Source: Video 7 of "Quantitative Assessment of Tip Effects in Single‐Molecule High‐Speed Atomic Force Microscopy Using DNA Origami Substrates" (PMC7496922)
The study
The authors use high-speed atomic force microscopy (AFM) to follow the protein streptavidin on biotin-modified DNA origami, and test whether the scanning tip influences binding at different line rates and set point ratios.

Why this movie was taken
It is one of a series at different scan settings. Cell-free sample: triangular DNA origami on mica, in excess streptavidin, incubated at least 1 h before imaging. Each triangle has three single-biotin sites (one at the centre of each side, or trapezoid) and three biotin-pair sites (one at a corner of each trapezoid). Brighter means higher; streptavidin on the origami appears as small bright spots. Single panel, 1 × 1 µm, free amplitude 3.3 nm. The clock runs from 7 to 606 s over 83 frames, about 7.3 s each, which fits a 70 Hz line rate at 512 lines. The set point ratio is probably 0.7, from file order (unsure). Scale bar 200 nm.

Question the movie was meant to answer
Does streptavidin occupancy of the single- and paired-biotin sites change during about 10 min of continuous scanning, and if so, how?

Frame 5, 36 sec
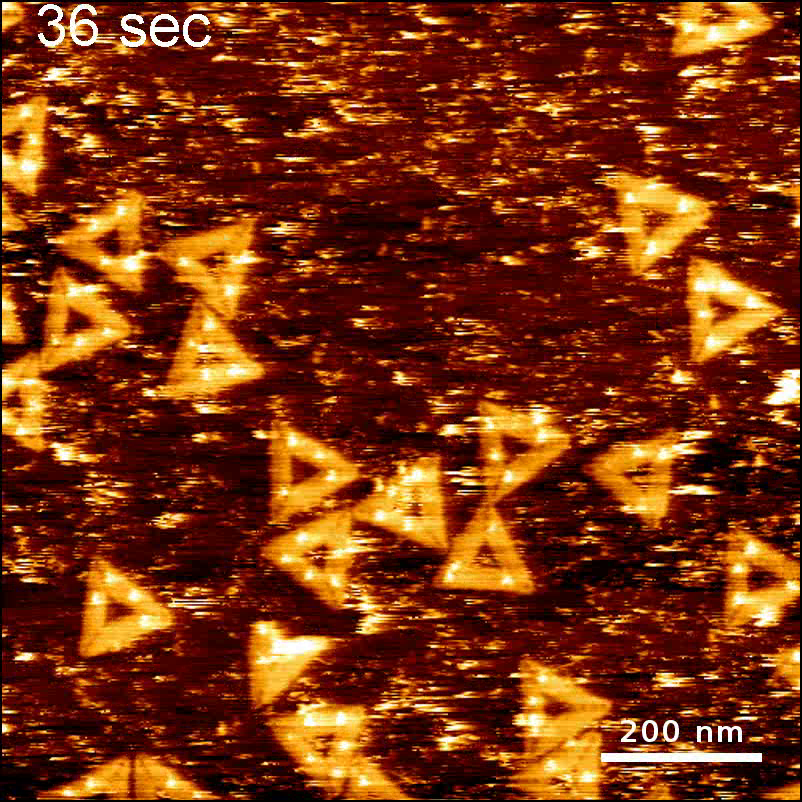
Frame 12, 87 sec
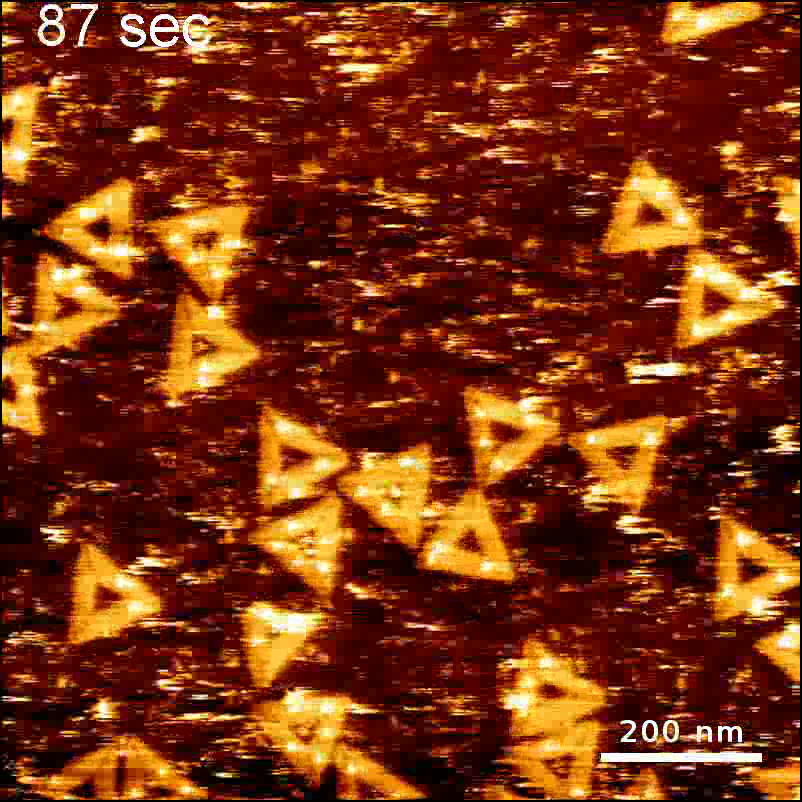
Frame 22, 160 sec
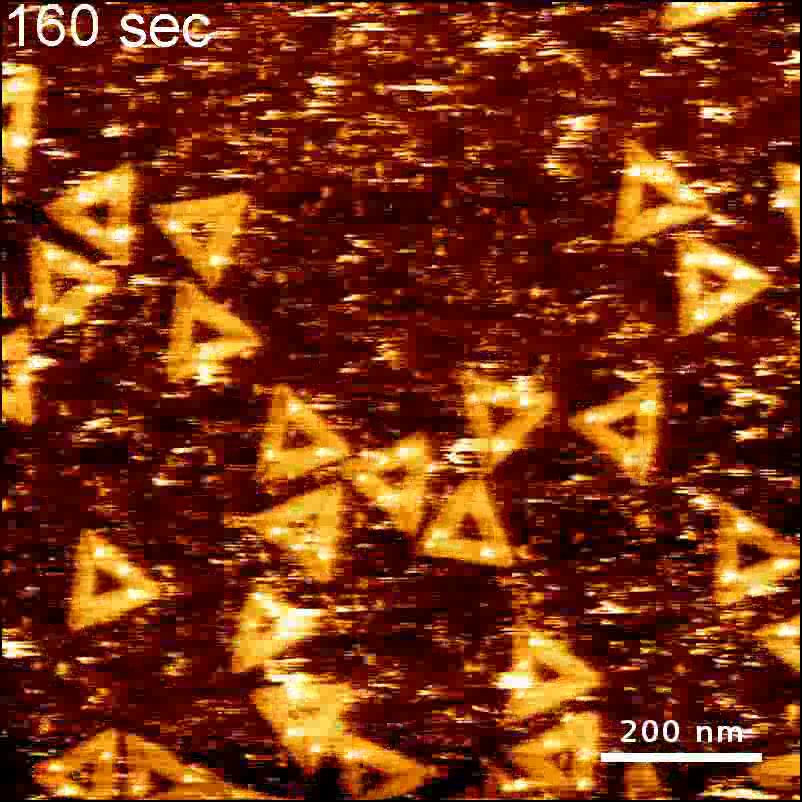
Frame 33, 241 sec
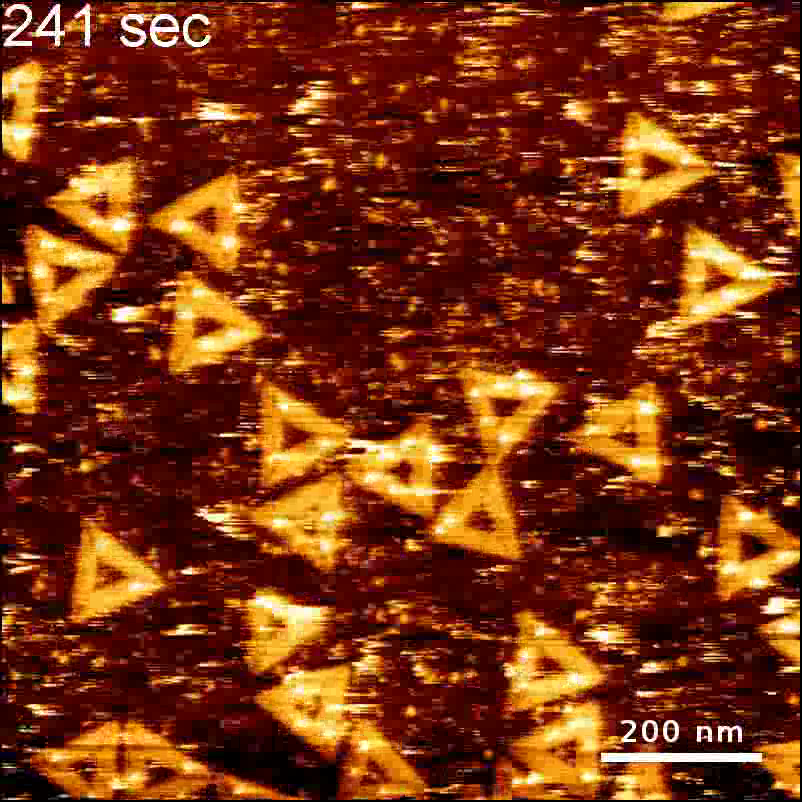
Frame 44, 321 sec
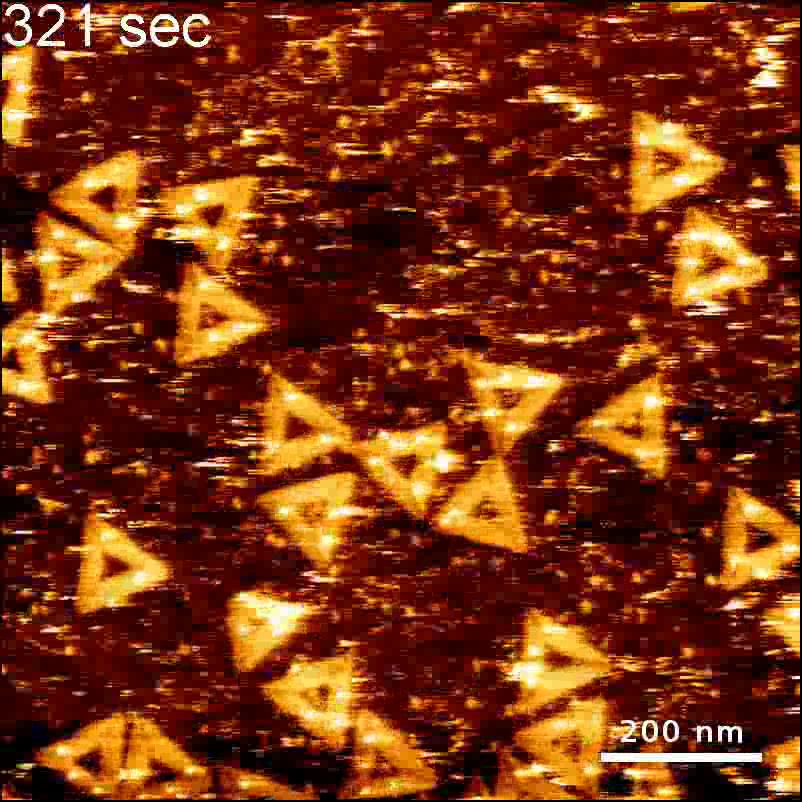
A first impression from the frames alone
Two boards stay joined vertex to vertex while the lower one swings, as if hinged. The two vertices meet in an hourglass from 21 s and remain touching or nearly so through most sheets. The lowest board's base is level at 58 s, tilted from 73 s and for much of the middle of the movie, and near level again by 482 s, yet its apex stays at the contact. Blunt-end stacking between origami is established in general, but whether these vertices have exposed ends depends on the design. A streptavidin bridge, tangled loops or simple crowding are alternatives.

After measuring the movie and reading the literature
Two DNA triangles turn together at one corner
In one movie, one pair of DNA origami triangles stayed corner to corner for about ten minutes under a fast AFM tip and turned in opposite senses as if loosely hinged, but what holds the corners together was not tested.

What is not tested comes first. Nothing in these movies blocks the vertex ends or pauses the scan, so neither the bond's nature nor what drives the motion can be settled. The clear opposed swing rests on one pair: 1 of 11 neighbouring pairs here, and 1 of 5 vertex-contact candidates across four tracked movies.

DNA origami triangles on mica jostle under the scanning tip. The first reader saw two that seemed joined at a corner while the lower one swung. I fitted a rigid triangle to twelve boards in all 83 frames. The facing vertices stay a median 5.4 nm apart, and their separation vector varies by 4.0 nm, close to the 3.4 nm tracking noise. In ten other neighbouring pairs that spread is 8.7-42.5 nm, though none has corners as close. Both boards turn, by about 13 degrees each, in opposite senses (r = -0.86, beyond the shift null and the 65 other board pairs). Pairing the two records wrongly in time raises the spread to 11 nm, with 0 of 66 shifts as tight as the data. Drift or shear would turn neighbours alike.

This behaves as two loosely pinned levers coupled at a corner. It is not a swing about a fixed point: L's least-moving point is not its apex. Late on, the contact loosens or moves sideways, with 9 of the 13 frames above 10 nm at frame 60 or later, and the on-axis neck falls to near background, so a brief parting is possible.

The neck is lower than the boards and never as bright as streptavidin, which disfavours a protein bridge. Stacked helix ends are the likeliest link because the same laboratory refers to such vertex dimers of these triangles. A tangled strand would look the same.

Other movies support lasting contact more than hinging. Corner contacts persist in s006 and s017 with spreads below their nulls, but s006 hardly turns (6 degrees, r = +0.17) and s017 is weak (r = -0.37). In s013 one candidate fails its null and the other separates or is mistracked. In s003, pairs without vertex contact give r = -0.43 or a spread of 4.7 nm, so neither measure alone proves a joint. s012 was opened but not measured.

The paper reports streptavidin occupancy only. Figure S2 prints this field's first and last frames without comment and places it at set point ratio 0.8. Figures 1, 2, 3 and 5 were not opened. The nearest paper opened, PMC12058615, knows vertex dimers. What remains new is the coupled turning of one pair: a modest result that needs more pairs and thymine-capped vertices.

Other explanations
1. Chance proximity of independently moving boards: about 6%. Against: 0 of 66 shifts, r = -0.86. For: one pair picked by eye, slow motion and few independent turns.
2. Crowding by central board C as sole cause: about 5%. C lies against L late, but nearest L-C corners spread 11.5 nm and C's angle correlates weakly (0.14 with U, -0.23 with L).
3. Streptavidin bridge: about 5%. No neck in 81 frames reached streptavidin brightness; a low or tip-swept bridge is not strictly excluded.
4. Tangled scaffold loop or stray strand: about 20%. A faint neck would fit; not separable from stacking here.
5. Scan distortion or drift: about 1%. Would turn neighbours alike.
Template bias toward a touching neighbour could lower the measured spread; not tested separately. The contact is plain in raw crops.

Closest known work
Nearest: PMC12058615 (opened): same group, triangles, mica, HS-AFM; refers to dimers by blunt-end stacking at vertices and counts adsorbed dimers. Left as new: the opposed turning of one joined pair and its roughly 25 deg range; the parts read follow no single joint. Its supplement was not opened.
PMC4560778 (opened by keyword): HS-AFM of origami moving and stacking on lipid bilayers; triangles close-packed; no joint tracking found.
PMC5312864 (opened by keyword): blunt-end-joined blocks with a designed hinge inside the block; here the joint is undesigned and between boards.
PMC8252642 (opened by keyword): triangle lattices, blunt-end stacking as a possible crosslink.
PMC7229852 (opened by keyword): simulation of a single triangle, fluctuations mostly at vertices.
PMC9268156 (abstract only): lattice rearrangement on bilayers.

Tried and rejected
Lab-frame pivot search did not place L's pivot at its apex, so a swing about a fixed point is rejected. Affine drift correction was poor for some boards; conclusions use relative coordinates. Board R turns about 64 deg without a lasting vertex partner, so turning alone is no sign of a bond. Automatic detection in other movies printed no results; hand-seeded pairs were used, so contacts were not counted without selection. s003 was first taken as a clean negative control, but its pair never had a vertex contact, so it shows only that the tracker detects free motion. No shift null for r was run in other movies. Distances in nm depend on the assumed template radius (58 px); the vector spread stays 3.6-4.5 nm for 40-70 px.

